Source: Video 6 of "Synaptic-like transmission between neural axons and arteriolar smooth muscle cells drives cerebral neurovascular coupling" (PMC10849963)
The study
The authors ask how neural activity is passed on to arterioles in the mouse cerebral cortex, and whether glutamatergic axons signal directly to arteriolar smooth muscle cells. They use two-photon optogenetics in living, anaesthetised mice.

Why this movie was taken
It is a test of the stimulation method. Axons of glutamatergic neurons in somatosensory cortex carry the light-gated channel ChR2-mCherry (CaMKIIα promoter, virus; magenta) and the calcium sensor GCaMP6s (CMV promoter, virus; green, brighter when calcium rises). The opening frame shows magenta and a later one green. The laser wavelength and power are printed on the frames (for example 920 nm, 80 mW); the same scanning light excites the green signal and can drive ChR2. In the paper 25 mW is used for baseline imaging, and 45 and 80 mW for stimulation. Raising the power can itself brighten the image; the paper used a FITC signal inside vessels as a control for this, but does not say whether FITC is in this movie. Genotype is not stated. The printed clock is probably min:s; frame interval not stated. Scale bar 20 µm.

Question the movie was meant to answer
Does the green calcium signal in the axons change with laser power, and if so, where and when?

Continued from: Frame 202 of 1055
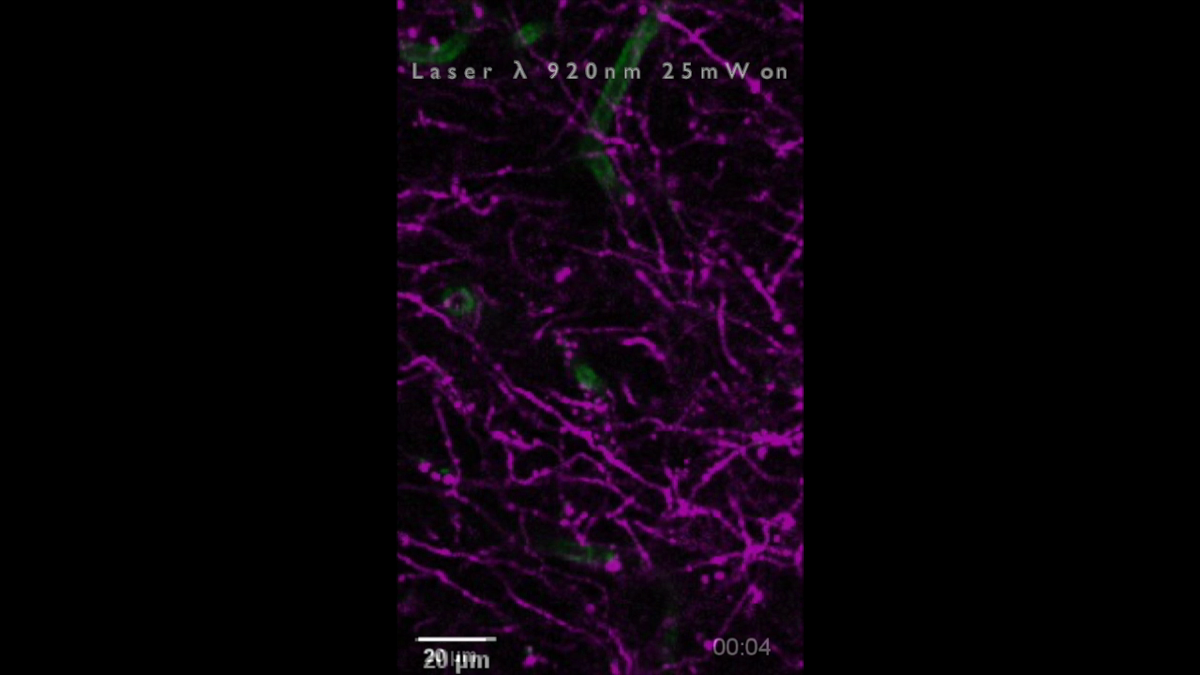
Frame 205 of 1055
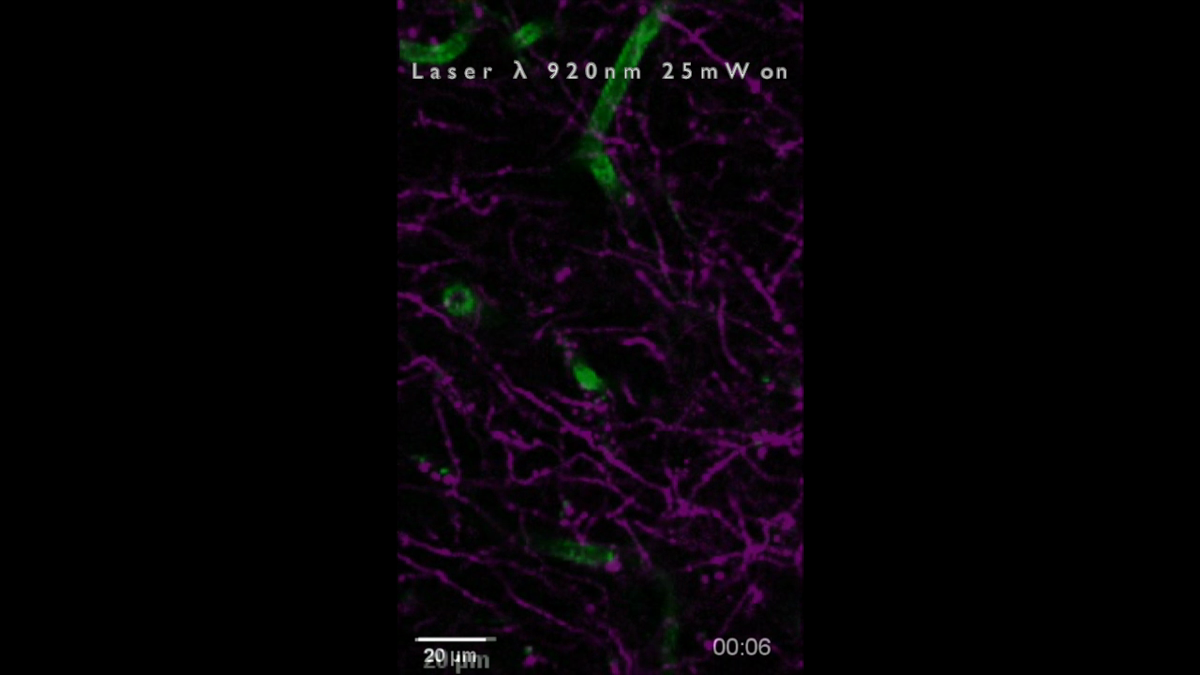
The neurons still show no readable calcium response at 25 mW: between 00:04 and 00:06 nearly all green structures brighten while the ChR2-mCherry map dims, so the cross-fade explains most of the change. What emerges is the first candidate axonal GCaMP6s: tiny green specks on and beside beaded mCherry processes and a faint, thin thread below the long band. They could be varicosities with enough resting calcium to be seen, but the fade may simply be uncovering them.

The broad bands look increasingly like capillaries, with smooth sides, a bend and mottled interiors. If plasma dye fills them, passing red cells, which exclude dye, could produce the mottling. The oval patch goes from a darker core to nearly filled, which could also reflect such passage, though fade or a cell's calcium cannot be excluded.

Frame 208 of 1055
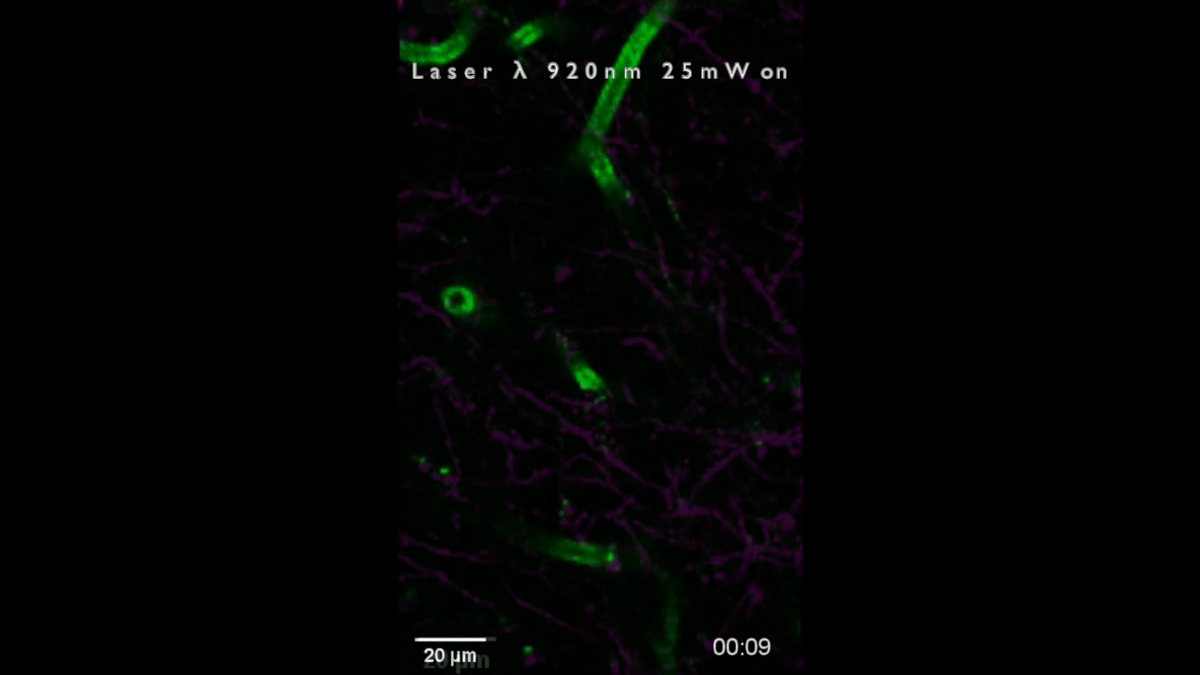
The neurons show no clear calcium response at 25 mW between 00:06 and 00:09; the ChR2-mCherry map has nearly faded out and the overall gain in green is still mostly the cross-fade. The capillary reading gains support, because the long band and the lower segment now both show two bright edges along a dimmer centre, the lengthwise counterpart of the ring around its dark core. This could be plasma dye flowing around red cells or a labelled vessel wall, and the oval patch regaining a darker core fits either.

The best axonal candidate is the row of tiny beads below the long band, which now reads as a varicose fibre with visible resting GCaMP6s. Other specks remain sparse and near the noise. Many lie on ChR2-mCherry fibres, since the map and the recording line up at the same magnification, so several of these varicosities probably carry both channel and sensor. The printed scale bars differ by about 8%, which only adds that much uncertainty to sizes.

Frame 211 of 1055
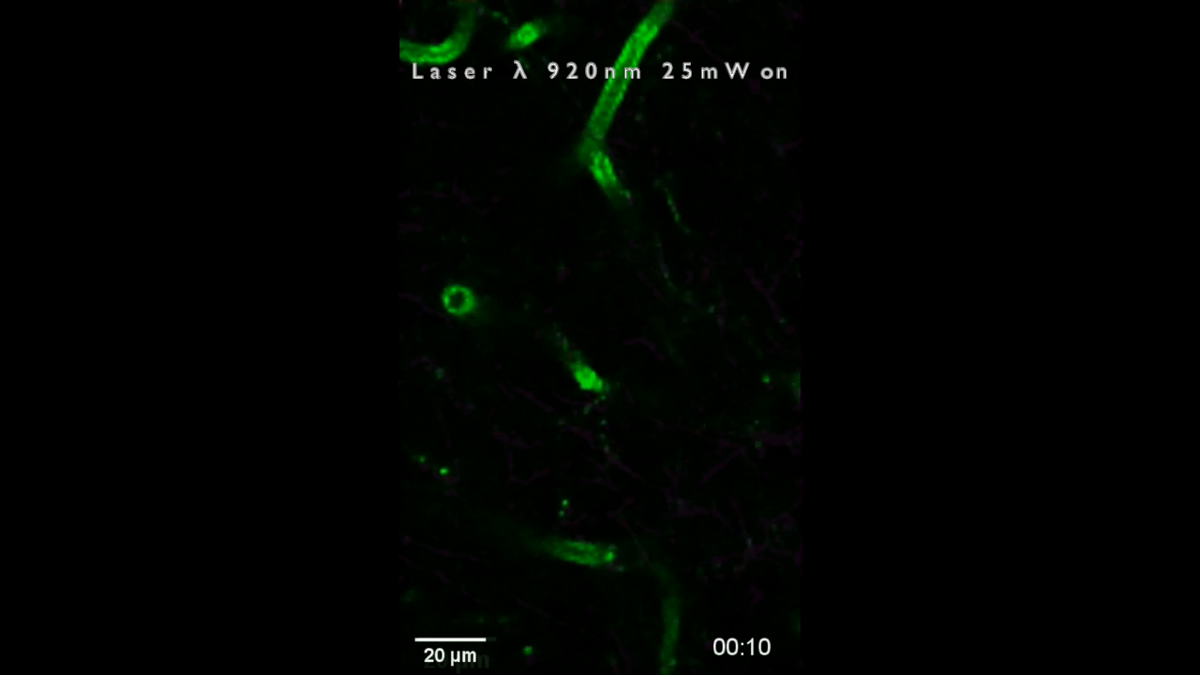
The neurons show no convincing calcium response at 25 mW by 00:10. With the ChR2-mCherry map almost gone, the axons' resting state becomes easier to read: besides the beaded fibre below the long vessel-like band, a second row of GCaMP6s specks runs about 15 µm from the oval patch toward a labelled process, and a bead pair sits above the lower band. Spacing of a few micrometres suits axonal varicosities, probably with enough sensor and resting calcium to show. They look crisper than at 00:09, but the last of the fade could account for that, so they serve as a provisional baseline.

The oval patch has filled in again while the ring keeps its dark core. Fluctuating filling fits red cells passing through dyed plasma in a tilted capillary, although noise or a cell's calcium is possible. The ring's steadier core fits either a labelled wall or an averaged column of red cells.

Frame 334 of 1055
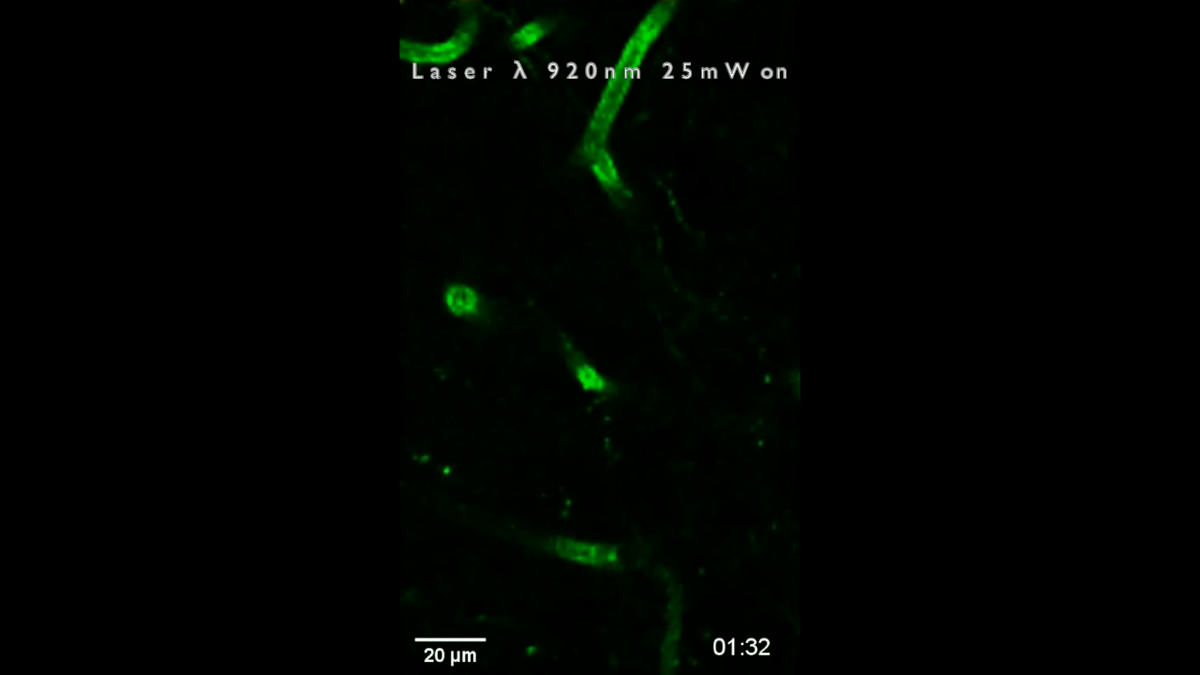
The axons hold a steady resting state at 25 mW. From 00:10 to 01:32 the beaded fibre below the long vessel keeps its path and roughly its brightness, and the sparser GCaMP6s beads show no shared rise. A few single beads do brighten for one scan, such as one near the field edge at 00:46, so isolated spikes or small bursts may occur. This is the first usable baseline free of the cross-fade. It suggests that baseline scanning does not visibly drive ChR2-bearing axons into sustained calcium entry, although small transients could be missed and ongoing weak drive from the start cannot be excluded.

The vessels change more. The ring's core is usually dark but fills for a single scan at 00:46 and several times between 01:12 and 01:32, emptying again by the next. Plasma gaps between red cells probably cause this, so dye in the lumen, possibly FITC, is now likelier. A labelled wall alone or a nucleus explains it poorly. If this is dye, these vessels offer an in-frame control when power rises.

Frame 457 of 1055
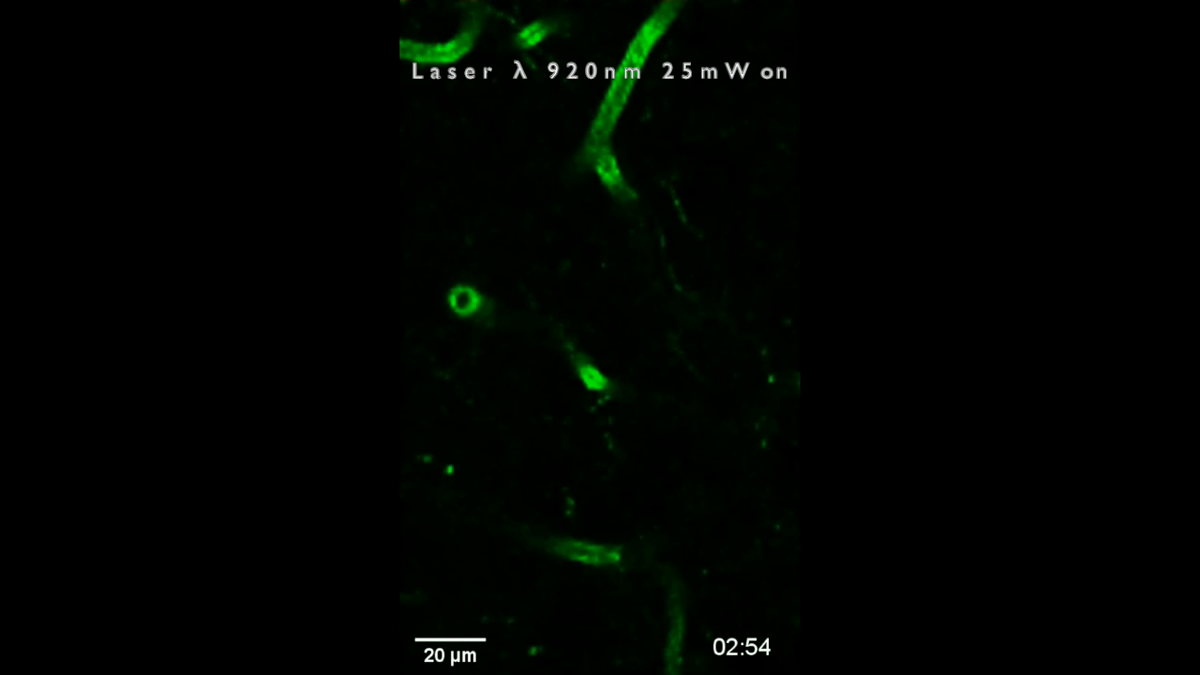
The axons stay at their resting state at 25 mW, with no sustained or shared calcium rise from 01:32 to 02:54. The fibres below the long vessel keep their paths, but at about 01:52 a bead on the lower, curving one roughly doubles in brightness for a single scan, and a few others flicker weakly near 02:20. Such brief events fit occasional spontaneous spikes or weak ChR2 drive. Nearly three minutes of baseline scanning has therefore not visibly driven progressive calcium loading. Vessels and beads shift together by about 1 µm, probably slight tissue drift, so a single bead could brighten or fade just by moving through focus.

The ring's core remains dark most of the time but fills as brightly as its wall at about 02:29 and 02:50, each time for one scan. Such fast, irregular filling is too brief for a change in a nucleus or wall and fits plasma passing between red cells. A labelled wall could still add to the constant rim. If the wall carries GCaMP6s, the vessels would not be a fully calcium-blind control when power rises.

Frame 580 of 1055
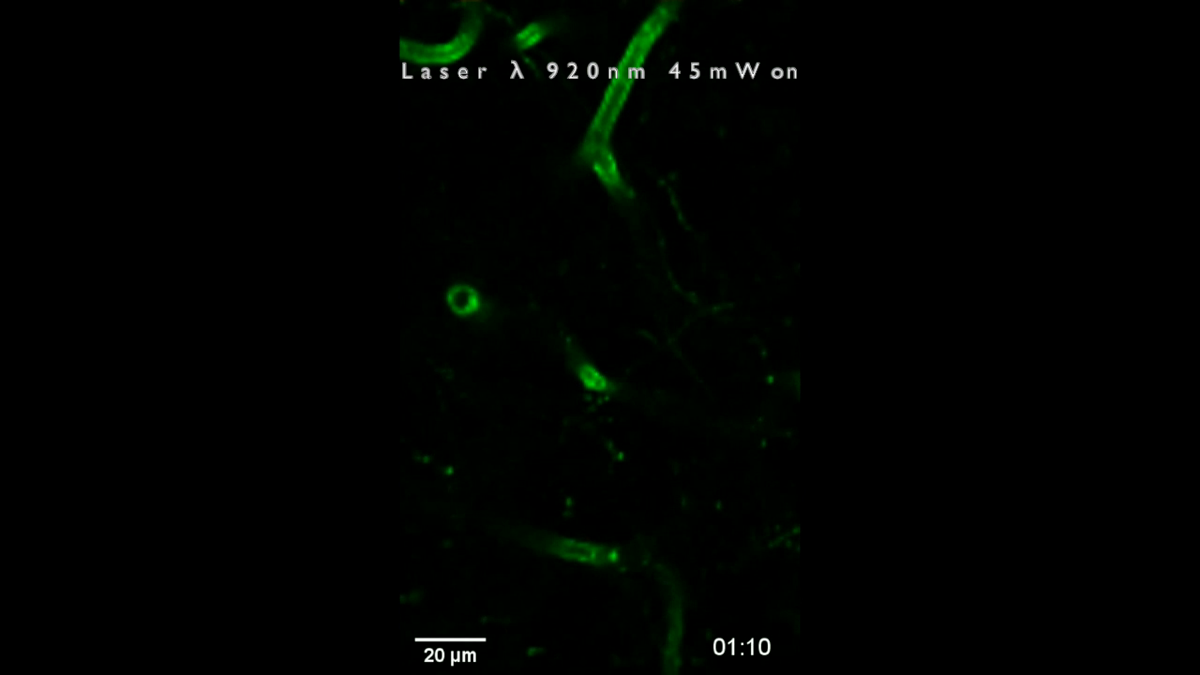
At 45 mW the axons show sparse, brief and local signals but no field-wide calcium rise. At about 00:37 the lower stretch of the curving fibre below the long vessel brightens, and near the field edge two or three aligned GCaMP6s beads spanning under 10 µm stand out at 00:42 and again at 01:07 but are absent between. Also at 01:07 a process about 10 µm long beside the oval patch lights along its length and is dark again by 01:10. These are probably short bursts of firing or local calcium entry, though they could be spontaneous. By 01:10 a thin fibre crossing below the curving one is clearer than at 00:14 or 00:28, and a bead cluster near the edge stands out.

The vessels did not brighten; the oval patch dims by about a fifth. Two-photon excitation should rise roughly threefold from 25 to 45 mW, so detector gain or display was probably lowered. The smoother background fits this, and better signal-to-noise alone could reveal faint fibres. The vessels therefore help only as a relative reference: several axonal beads gained against them. ChR2 drive is plausible but unproven. The ring and long vessel show no obvious change in width.

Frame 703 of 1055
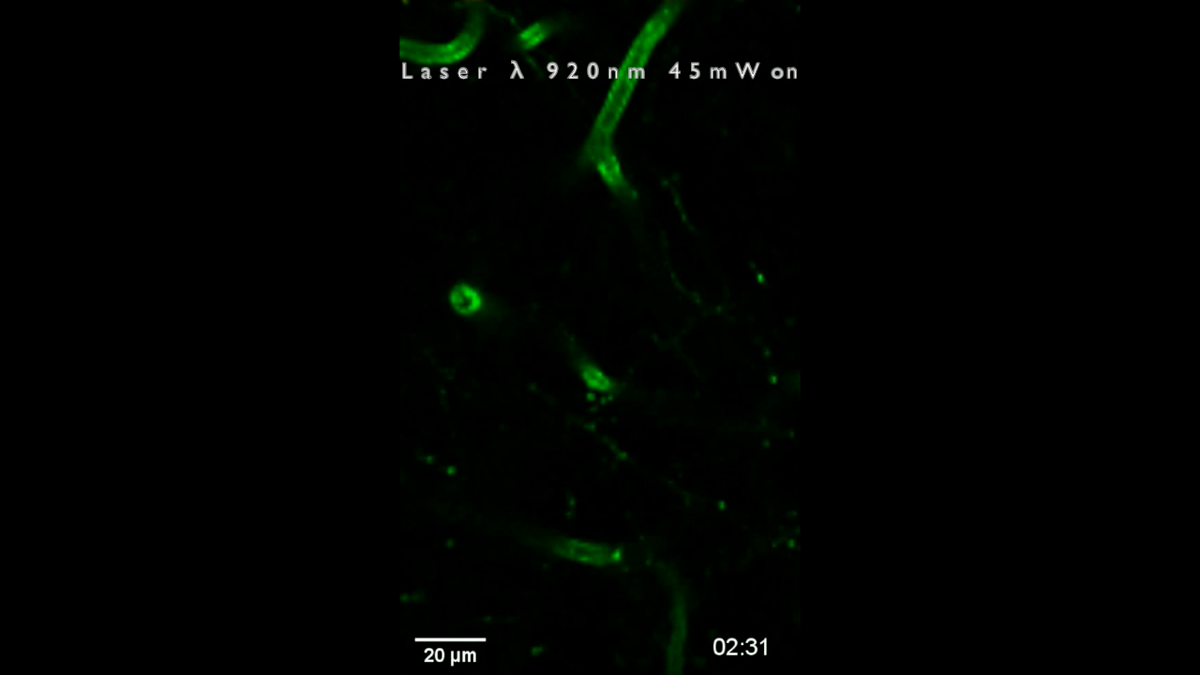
Individual axons now show clearer calcium transients at 45 mW, partly separate and partly together. At 01:36 the bead cluster near the edge of the field brightens and then fades. At about 01:58 the lower end of the curving fibre below the long vessel lights alone for several seconds. Then several fibres overlap: from about 02:05 to 02:24 a process about 13 µm long beside the lower vessel lights along its length, the thin crossing fibre flares twice, and at about 02:16 to 02:19 a bead at the end of the diagonal ChR2-mCherry process and the bead pair near the edge join in. Most are dim again by 02:31.

Power is constant here and the vessels do not brighten in step, which weakens my earlier explanation by signal-to-noise alone for these events. Brief spike bursts loading GCaMP6s are likely. The process beside the lower vessel and that bead lie on ChR2-mCherry, so direct drive is plausible. Their overlap could also reflect shared network input or spontaneous activity, and the short process could be dendritic.

The ring's core partly fills at 02:31, again consistent with plasma passing between red cells. No vessel clearly changes width.

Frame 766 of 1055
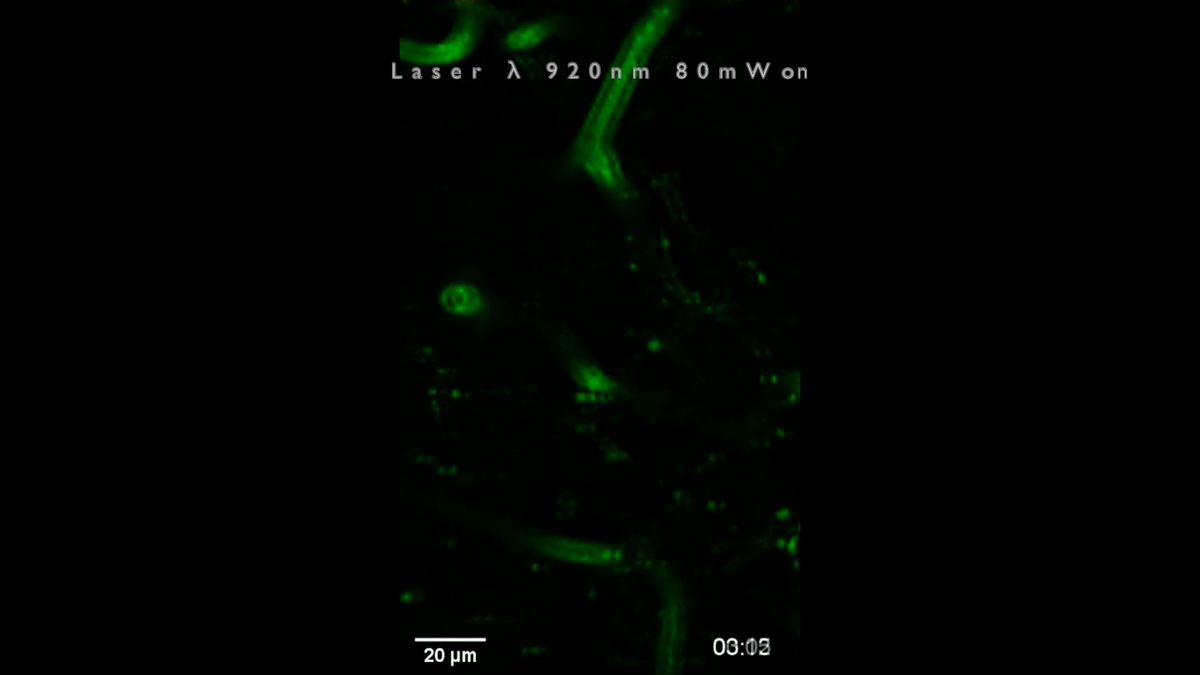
One axon fires in repeated, separate episodes at 45 mW, with power unchanged. The curving fibre below the long vessel brightens in its middle stretch at about 02:52, 02:57 and most strongly at 02:59 to 03:00, but is back near rest at 03:02. It lights again at 03:04, and by 03:06 beads along roughly 20 µm are bright, including its lower end, which had flashed alone at about 02:39. This on-off pattern fits discrete spike bursts, each loading GCaMP6s and clearing within a few seconds, driven by ChR2 or spontaneous. Different stretches dominate different episodes, although a spike should cross the fibre in under a millisecond. Boutons of one cortical axon can differ in calcium handling (PMC4948842), but local ChR2 drive or two overlapping fibres are also possible. The process beside the oval patch lights at about 02:51; most other fibres stay near rest.

The oval patch fills brightly at 02:52 while the ring's core partly fills, and both darken again by 02:59, which fits plasma gaps between red cells.

The first 80 mW picture is cross-fading in, offset by about 3 µm, so doubled beads and the wider ring are not new varicosities or dilation. A few beads, including a large one between the oval patch and the crossing fibre, lack a clear 45 mW counterpart; they may be newly active axons or newly in focus.

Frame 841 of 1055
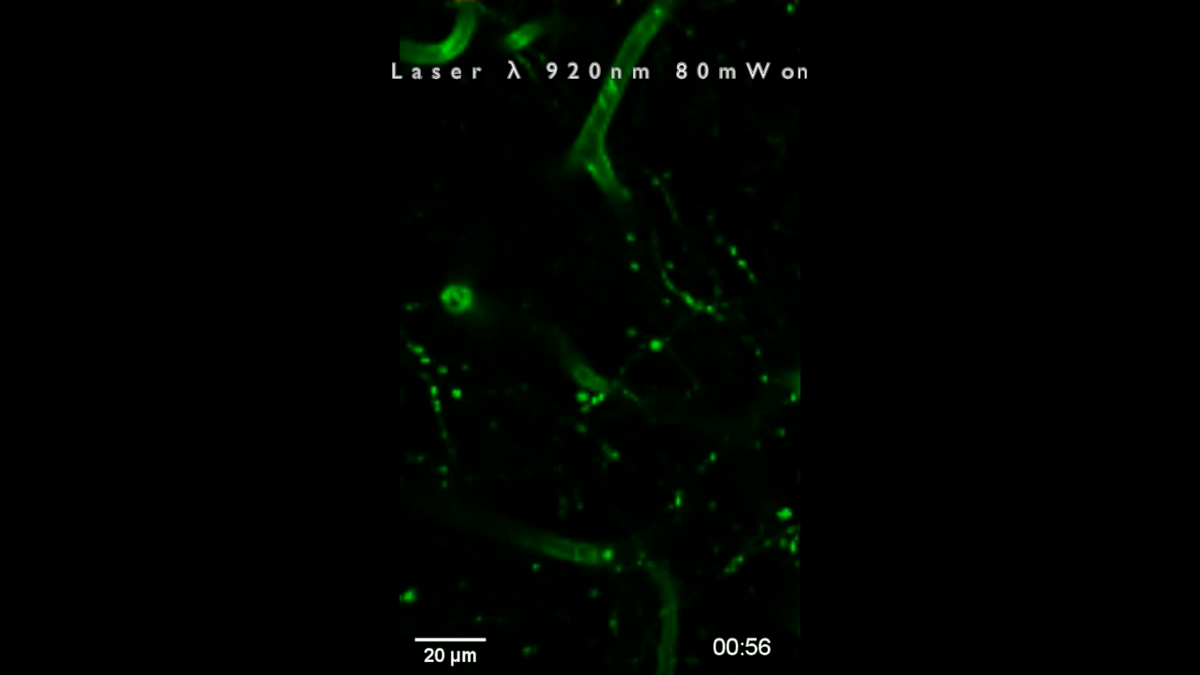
At 80 mW many more axons carry visible calcium, and they keep it for most of a minute. By 00:14, beaded fibres are lit below the long vessel, below the ring and toward the opposite edge, while a thin fibre strings the large bead I flagged earlier between the oval patch and the main fibre. The area of bright beads outside the vessels has roughly doubled across the switch.

Part of that step is probably a shift of focus. The long vessel's end now opens into a fork and the bend of the lower vessel is about twice as bright, while the vessels near the upper edge are dimmer, so the vessels are a poor brightness control here. The large bead also appears at once and then stays almost constant, unlike a changing calcium signal.

The firmer evidence is separate timing at constant power. The main fibre's lower stretch strengthens at 00:22, weakens, then brightens strongly at 00:56; a short process crossing the bend flashes at 00:29; the row near the edge is strongest around 00:20 to 00:40. Repeated spike bursts, probably ChR2-driven and superimposed on raised calcium, would explain this.

The ring's core clears by 00:22 and partly refills at 00:56, as red-cell traffic would produce. The long vessel dims by about a quarter; no vessel clearly changes width.

